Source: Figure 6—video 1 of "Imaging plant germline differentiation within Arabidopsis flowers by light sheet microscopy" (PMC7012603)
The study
The authors develop a light sheet microscopy method for live imaging of germline cells inside Arabidopsis thaliana floral buds. Buds are detached, sepals are removed to expose the anthers, and the buds are embedded in medium with low melting point agarose and imaged with a 10x objective.

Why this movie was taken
It is an example of using the method to follow a protein's localization. It shows pollen mother cells (PMCs, the male cells that enter meiosis) in an anther, starting before meiosis. The single grey channel is PCNA:TagRFP, a fluorescent fusion of proliferating cell nuclear antigen, a nuclear protein whose distribution within the nucleus is used to monitor S-phase (DNA replication). The text describes cells that also carry the meiotic marker ASY1:eYFP, but the caption lists only PCNA here. One panel; images every 15 min; the printed clock runs from 0 to 1201 min. Each time point is repeated over several video frames. Scale bar 5 µm. A yellow arrow is drawn in the frames; the paper does not say what it marks.

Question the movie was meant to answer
Does the distribution of PCNA in PMC nuclei change over time, and if so when, how, and for how long?

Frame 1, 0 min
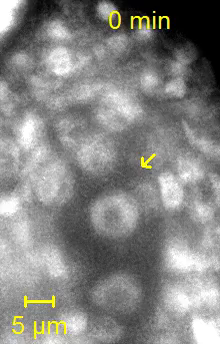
The tissue is a young anther lobe, where pollen mother cells (PMCs) sit in the centre, enclosed by the tapetum that nourishes them and by the outer wall layers. Each PMC must copy its DNA once, in premeiotic S-phase, before its chromosomes pair and recombine.

PCNA is the ring-shaped clamp that holds DNA polymerase on its template. In other plant and animal cells it is spread through the nucleoplasm in G1 and G2, but concentrates into speckles at replication sites during S-phase, so its pattern can time replication in a living cell. The experiment asks when that redistribution occurs in PMCs and how long it lasts.

At 0 min, the central cells, probably PMCs, have large round nuclei about 8 µm across, set in broad, dim cytoplasm. In the clearest one, PCNA:TagRFP fills the nucleoplasm fairly evenly and is excluded from a large central nucleolus, leaving a ring; the nucleus below it looks similar but fainter. No distinct replication foci are resolved, which fits a cell outside active S-phase. One image cannot separate G1 from G2, and blur could hide fine foci. Smaller, brighter nuclei around them probably belong to tapetal and wall cells, which also carry PCNA.

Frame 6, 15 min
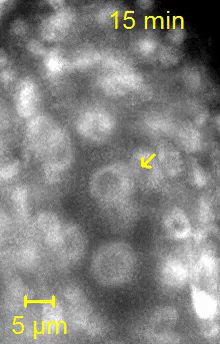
The PMCs show no convincing PCNA redistribution over these 15 min. The central nucleus still carries PCNA:TagRFP through its nucleoplasm around a dark nucleolus, and the PMC nucleus below it keeps a fairly even, fainter signal. No replication foci are resolved in either, so both still look outside active S-phase, though G1 and G2 remain indistinguishable.

The probable PMC at the upper end of the row now has a brighter, patchier nucleus with a darker interior. This is probably a different optical section, perhaps one that includes its nucleolus, rather than PCNA loading onto DNA: the nuclei have moved together by about 5 µm, and several neighbours have changed focus, as expected if the anther shifted or grew. A small nucleus at the flank, probably tapetal, now also shows a nucleolar gap.

In Arabidopsis, premeiotic S-phase lasts hours, so little change in one interval is unsurprising.

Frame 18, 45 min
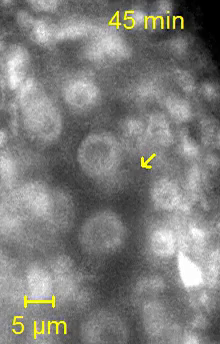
The PMCs still show no sign of entering or leaving S-phase: over these 30 min, PCNA:TagRFP stays spread through the nucleoplasm. The central nucleus now shows a clear rim around a large nucleolus, and the one below it remains fainter and even. A third large, dim nucleus with a dark interior, probably another PMC, has come into view further down the row. Similar patterns in neighbouring PMCs would fit cells at a similar stage, but they do not separate G1 from G2.

The nuclei travel together by another 5-6 µm while their spacing hardly changes. The whole anther is therefore being displaced, perhaps by growth of the bud or its filament, rather than this part of the lobe stretching.

The patchy nucleus at the upper end has resolved into a ring, which supports a change of optical section rather than replication foci. It remains smaller and brighter than the PMC nuclei, so my earlier PMC label is doubtful; it may be tapetal.

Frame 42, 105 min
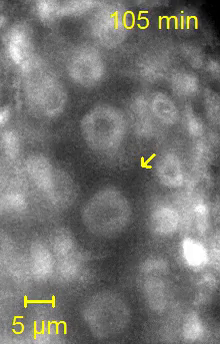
The PMCs keep PCNA:TagRFP spread through the nucleoplasm over this hour, and no lasting speckles appear, so none shows the coarse late-S pattern. Early S-phase is not excluded: in Arabidopsis roots, its PCNA dots are only 1.1-1.4 times brighter than the diffuse signal (PMC4945867), probably too little to resolve here. The central nucleus now shows a smaller, sharper dark core, but it passed through a blurred view just beforehand, so a different section through the nucleolus is likelier than nucleolar shrinkage. The third nucleus down the row is now fully in view, about 8 µm wide, with the same dim, fairly even signal. The three neighbours look alike, but diffuse PCNA can mean G1, unresolved early S-phase or G2, so it does not show that they share a stage.

The anther's drift has slowed to roughly 3-5 µm in the hour. The upper nuclei move further than the lower ones, and the two central PMC nuclei end about 1 µm further apart, so the displacement is no longer quite rigid. Slight lobe growth or tilting could explain this.

The nucleus at the upper end of the row stays about 7 µm wide, smaller and brighter than the PMC nuclei, and it dims only about as much as they do. It may be tapetal, but its identity stays open.

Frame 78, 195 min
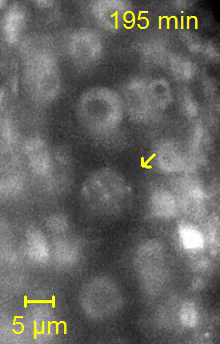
One PMC is now showing a replication pattern: in the nucleus below the central one, probably the cell the arrow indicates, PCNA:TagRFP gathers into discrete speckles. Its signal is still even at 135 min, faintly granular at 150, clearly speckled at 165, and strongest at 180, with bright spots inside and at the nuclear edge. By 195 min the spots are weaker, though still distinct, and a diffuse nucleoplasmic pool persists throughout.

This fits clamps concentrating at active replication sites. In Arabidopsis roots, coarse PCNA speckles at the nuclear and nucleolar edges mark late S-phase, and they follow an early S-phase of fine dots lasting about an hour (PMC4945867). Late S-phase is therefore the likely stage here, and this cell was probably already replicating earlier, with foci too fine to resolve. The slight fading could mean replication is nearing its end, or that foci are leaving the optical section.

The PMC nuclei above and below stay even while drifting with it, so a general focus change is unlikely and the cells are not tightly synchronous.

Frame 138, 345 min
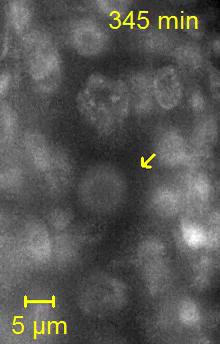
The arrowed PMC has probably finished replicating its DNA and entered G2, while both neighbouring PMCs now appear to reach late S-phase. In the arrowed nucleus, PCNA:TagRFP speckles are faint at 210 min and gone by 225-240, and the signal stays even through 345 min. The nucleus holds its position and size, so finished replication now explains the earlier fading better than lost focus. Its visible speckled phase lasted roughly an hour, as clamps were probably unloaded from copied DNA.

The upper PMC still forms a ring around its nucleolus at 255 min. After blurred views at 270-285 it is slightly granular at 300-315, speckled at 330, and carries distinct bright spots around its nucleolus and at its edge by 345, roughly 2.5-3 h behind the arrowed cell. The lowest PMC, even until about 300 min, gathers PCNA:TagRFP into a bright cluster at one nuclear edge with weaker spots inside at 330-345. This is probably late S-phase too, nearly in step with the upper PMC, although few separate foci are resolved. The arrowed cell is therefore the early one, and replication is staggered within the lobe.

The flank nucleus, probably tapetal, brightens from about 240 min and develops a sharp PCNA rim by 315-345. That could be the start of its own replication, growth or a different section.

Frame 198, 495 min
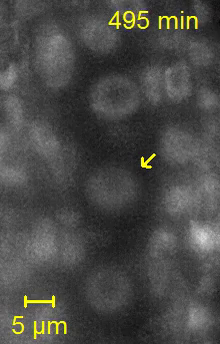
The upper and lowest PMCs have now probably completed replication too. In the upper one, PCNA:TagRFP speckles persist at 360 min, are weak at 375 and gone by 390, and from 405-420 the signal forms a smoother ring around the nucleolus. The nucleolus and nuclear rim stay in view, so clamp unloading explains the loss better than defocus. Its clearly speckled phase lasted roughly 45-60 min, close to that of the arrowed cell, suggesting a similar late-S programme run at staggered times. In the lowest PMC the bright edge cluster is weaker at 360 min and gone by 375, so it finishes at about the same time as the upper one. A single spot at the margin of the upper nucleus at 465-480 min could be a leftover focus or something lying against it.

The arrowed PMC keeps a mostly even signal, now for more than four hours after its speckles vanished, consistent with a sustained G2.

The flank nucleus, probably tapetal, carries a bright PCNA cluster on its PMC-facing edge from 360 to 480 min, strongest at 435-480 and weak by 495. It may be replicating its own DNA after the PMCs, an order also suggested by EdU labelling in Arabidopsis anthers (PMC4203904), although its shifting outline leaves a change of section possible.

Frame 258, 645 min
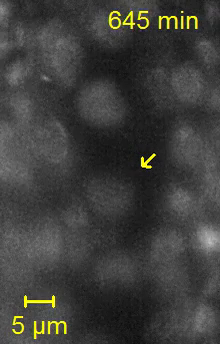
The nucleolus appears to shift to the nuclear edge in two PMCs, first in the arrowed one. There, PCNA:TagRFP thins on one side at 495-510 min, a deep unlabelled bite cuts into the margin at 525, and at 570-600 a bite lies on the side toward the lowest PMC. The upper PMC keeps a ring around its nucleolus until 555 min; the gap lies off centre at 570-585, becomes a bite in the margin at 615-630, and is faint at 645. The order matches the order in which these two cells finished replication.

In other Arabidopsis work, the nucleolus is central in early leptotene and peripheral in late leptotene, but G2 is estimated at about 7 h (PMC4203904). These shifts come only about 5 h and 3-4 h after the speckles vanished, so the cells may still be in G2, preparing for prophase. Rotation or a changed section could also move the gap, and PCNA alone cannot confirm the stage.

The PMC nuclei no longer move as a unit. The upper one shifts sideways by about 2-3 µm, while the lowest rises and flattens, bringing it about 4-5 µm closer to the arrowed nucleus. They may be migrating within their cells, though tissue tilt is possible. No PMC regains replication speckles, consistent with one completed round of S-phase.

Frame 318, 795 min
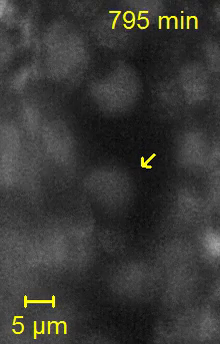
The nucleolus now seems to sit at the nuclear edge in both the upper and the arrowed PMC, and its position keeps changing. In the upper PMC, the nucleolus-like gap in PCNA:TagRFP returns as a deep bite that makes the nucleus kidney-shaped. It faces the flank nucleus at 660-705 min, lies on the side away from the arrowed PMC at 720, is back toward the flank side by 735, is weak at 750, and is on the opposite side by 765-795. The arrowed nucleus also carries a bite at 660 and 705 min and another on a lower side at 750-765, opposite to where its gap lay earlier.

In maize, whole-nucleus rotation accompanies prophase chromosome movement, but short recordings in Arabidopsis detected no such rotation at zygotene and pachytene (PMC11252379). Slow turning, the nucleolus sliding beneath the envelope, or changing sections could each explain the shifts here. The published 7 h G2 (PMC4203904) would place both cells near the transition into early meiotic prophase.

The upper nucleus also moves about 3-4 µm and the arrowed one about 2 µm. The lowest rounds up again and moves back, which argues against steady migration of that nucleus.

PCNA:TagRFP stays diffuse in all three PMCs, with no replication foci returning, about nine hours after the arrowed cell's speckles vanished.

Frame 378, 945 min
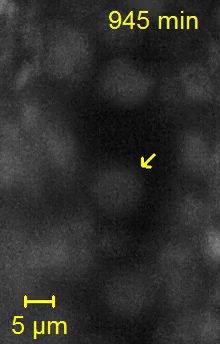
The PMC nuclei are still restless, as would fit early meiotic prophase, while PCNA:TagRFP remains diffuse with no replication foci. In the upper PMC, the nucleolus-like gap changes sides repeatedly. It lies within the outline on the side away from the flank nucleus at 810-825 min, cuts a bite on the flank-facing side at 840, returns to the other upper side at 885, is indistinct at 915, reappears there at 930, and is back on the flank-facing side by 945. Back-and-forth turning or sliding of the nucleolus would fit, though images 15 min apart could miss whole turns.

The arrowed nucleus, previously rounder, is flattened from about 840 to 885 min, shows a clear bite at 900 on the side away from the flank, and rounds up again by 915. Its nucleolus is therefore probably peripheral too; cytoskeletal forces may also deform the nucleus, or it may be tilting. In Arabidopsis, a half-moon of microtubules forms beside the nucleus as it moves to one side of the cell in early prophase (PMC6559805). The lowest nucleus moves about 2-3 µm away from it, mostly after 885 min.

The PMCs dim, but so do surrounding nuclei, so photobleaching or depth is likelier than PMC-specific loss of PCNA.

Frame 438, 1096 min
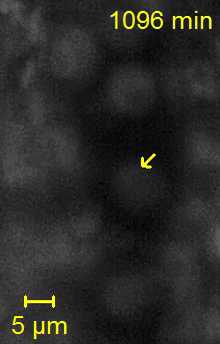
The PMC nuclei are still moving one by one inside their cells, which fits early meiotic prophase. The arrowed nucleus shifts about 3-4 µm sideways, mostly by about 1020 min, while the upper one moves less than 2 µm and the lowest barely at all. Drift of the whole anther would carry all three, so this nucleus is probably being moved by its own cytoskeleton, although local tissue deformation remains possible.

The upper nucleus keeps a round outline from 960 to 1020 min, but its nucleolus-like gap stays visible inside: on the flank-facing side at 975 and on the opposite side at 990-1020. It then cuts a bite on the lower part of that side at 1035, faces the arrowed PMC at 1050, and lies on the lower flank-facing side at 1065-1096. This sweep across the arrowed-facing side in about an hour is the clearest sign yet of the nucleus turning or the nucleolus sliding, though sections 15 min apart cannot tell the two apart.

The arrowed nucleus fades after 1020 min while its neighbours change less, so it is probably also moving in depth; selective PCNA loss cannot be excluded. PCNA:TagRFP remains diffuse in all three PMCs, with no replication foci about 14 hours after the arrowed cell lost its speckles, as expected if meiosis proceeds without another S-phase.

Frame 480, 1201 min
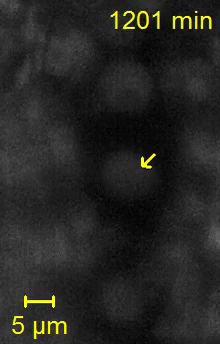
The PMCs end the movie probably in early meiotic prophase, with no second S-phase. PCNA:TagRFP stays diffuse and confined to all three nuclei, so their envelopes are probably intact and division has not begun. In Arabidopsis, G2 takes about 7 h and leptotene 5 h (PMC4203904), and prophase I at least 20 h (PMC6559805). At 13-16 h after the last visible replication, these cells would be expected around late leptotene or zygotene.

The nuclei keep reshaping. The upper one has its nucleolus-like gap on the flank-facing side at 1111 min, flattens with a bite on its lower side at 1126, and keeps a gap on the side facing the arrowed PMC through 1201, though its outline becomes rounder. This is consistent with a nucleolus that remains peripheral. The arrowed nucleus moves about 2 µm toward the upper PMC, while its neighbours shift about 1 µm. It also becomes slightly easier to see, which favours movement in depth over selective PCNA loss.

Overall, PCNA redistributes once in each PMC: speckles last roughly an hour in the arrowed cell, then, 2.5-3 h later, about 45-60 min in the upper one and some 30 min, as an edge cluster, in the lowest. The arrowed cell then stays diffuse for 16 h. Only late S-phase was resolved, so total S-phase length remains unmeasured.

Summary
Pollen mother cells (PMCs) copy their DNA once before meiosis, inside an anther lobe whose tapetum nourishes them. PCNA, the polymerase clamp, gathers at replication sites, so PCNA:TagRFP reports S-phase.

From 0 to 135 min, three large PMC nuclei keep PCNA diffuse around their nucleoli, so G1 and early S-phase with unresolved foci look alike. The arrowed PMC then forms speckles: faint at 150 min, clear at 165, strongest at 180, gone by 225-240. The PMC above turns granular at 300-315, is speckled at 330-360, strongest at 345, and clears by 390. The lowest PMC gathers PCNA into a cluster at one nuclear edge at 330-360. In Arabidopsis roots this pattern marks late S-phase (PMC4945867); it ends as clamps leave copied DNA.

From about 525 min in the arrowed PMC and 570 min in the upper one, the nucleolus appears to become peripheral. Both nuclei then reshape or turn, and the cells probably pass from G2 into early meiotic prophase. PCNA stays nuclear, with no second replication or division seen. General dimming is probably bleaching or depth.

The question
Yes: PCNA redistributes once, from diffuse to speckled and back to diffuse. In the arrowed PMC, speckles are visible from 150 to 210 min, clear for roughly an hour; the even signal at 105 and 495 min brackets this. The upper PMC repeats the change about 2.5-3 h later, mainly at 330-375 min, between its smooth rings at 105 and 495 min. The lowest does so almost together with the upper one, less clearly. Diffuse PCNA then persists to 1201 min, about 16 h in the arrowed cell.

The movie answers partly. The timing of visible speckles is clear to about 15 min in two cells and less certain in the third. Total S-phase length, its start and the G2-to-meiosis boundary are not resolved.

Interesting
1. The arrowed PMC finishes replication 2.5-3 h before two neighbours that finish almost together. A companion recording (Figure 6—video 2) also shows PMCs of one lobe speckling at different times over about 4 h. In fixed anthers, EdU labels all or none of the PMCs in a chamber (PMC4203904), so the cells may enter S-phase within a few hours and synchronise later, perhaps through cytoplasmic channels. I am fairly confident of the stagger, not of its cause. Tracking whole lobes in 3D, with short EdU pulses and mutants with altered cell connections, would test it.

2. The nucleolus moves off centre about 5 h after the speckles vanish in the arrowed PMC and 3-4 h after in the upper one, earlier than a 7 h G2 followed by leptotene would predict (PMC4203904). In the upper PMC the gap then changes sides repeatedly (660-1201 min). This could be slow nuclear turning or nucleolar sliding linked to homologue pairing; in Arabidopsis, nucleolus displacement needs SUN1 and SUN2, but short recordings found no whole-nucleus rotation (PMC11252379). Confidence is moderate for movement, low for mechanism, since sections change. Faster z-stacks with ASY1, nucleolar and envelope markers, plus actin or microtubule drugs or SUN mutants, could separate turning from sliding.

3. A flank nucleus, probably tapetal, shows peripheral PCNA spots at 360-480 min. The tapetum may replicate its DNA as PMCs pass from S-phase to G2; EdU labelling in Arabidopsis also suggests that PMC replication comes first (PMC4203904). Confidence is low; a tapetal marker with EdU and ploidy measurements would test it.

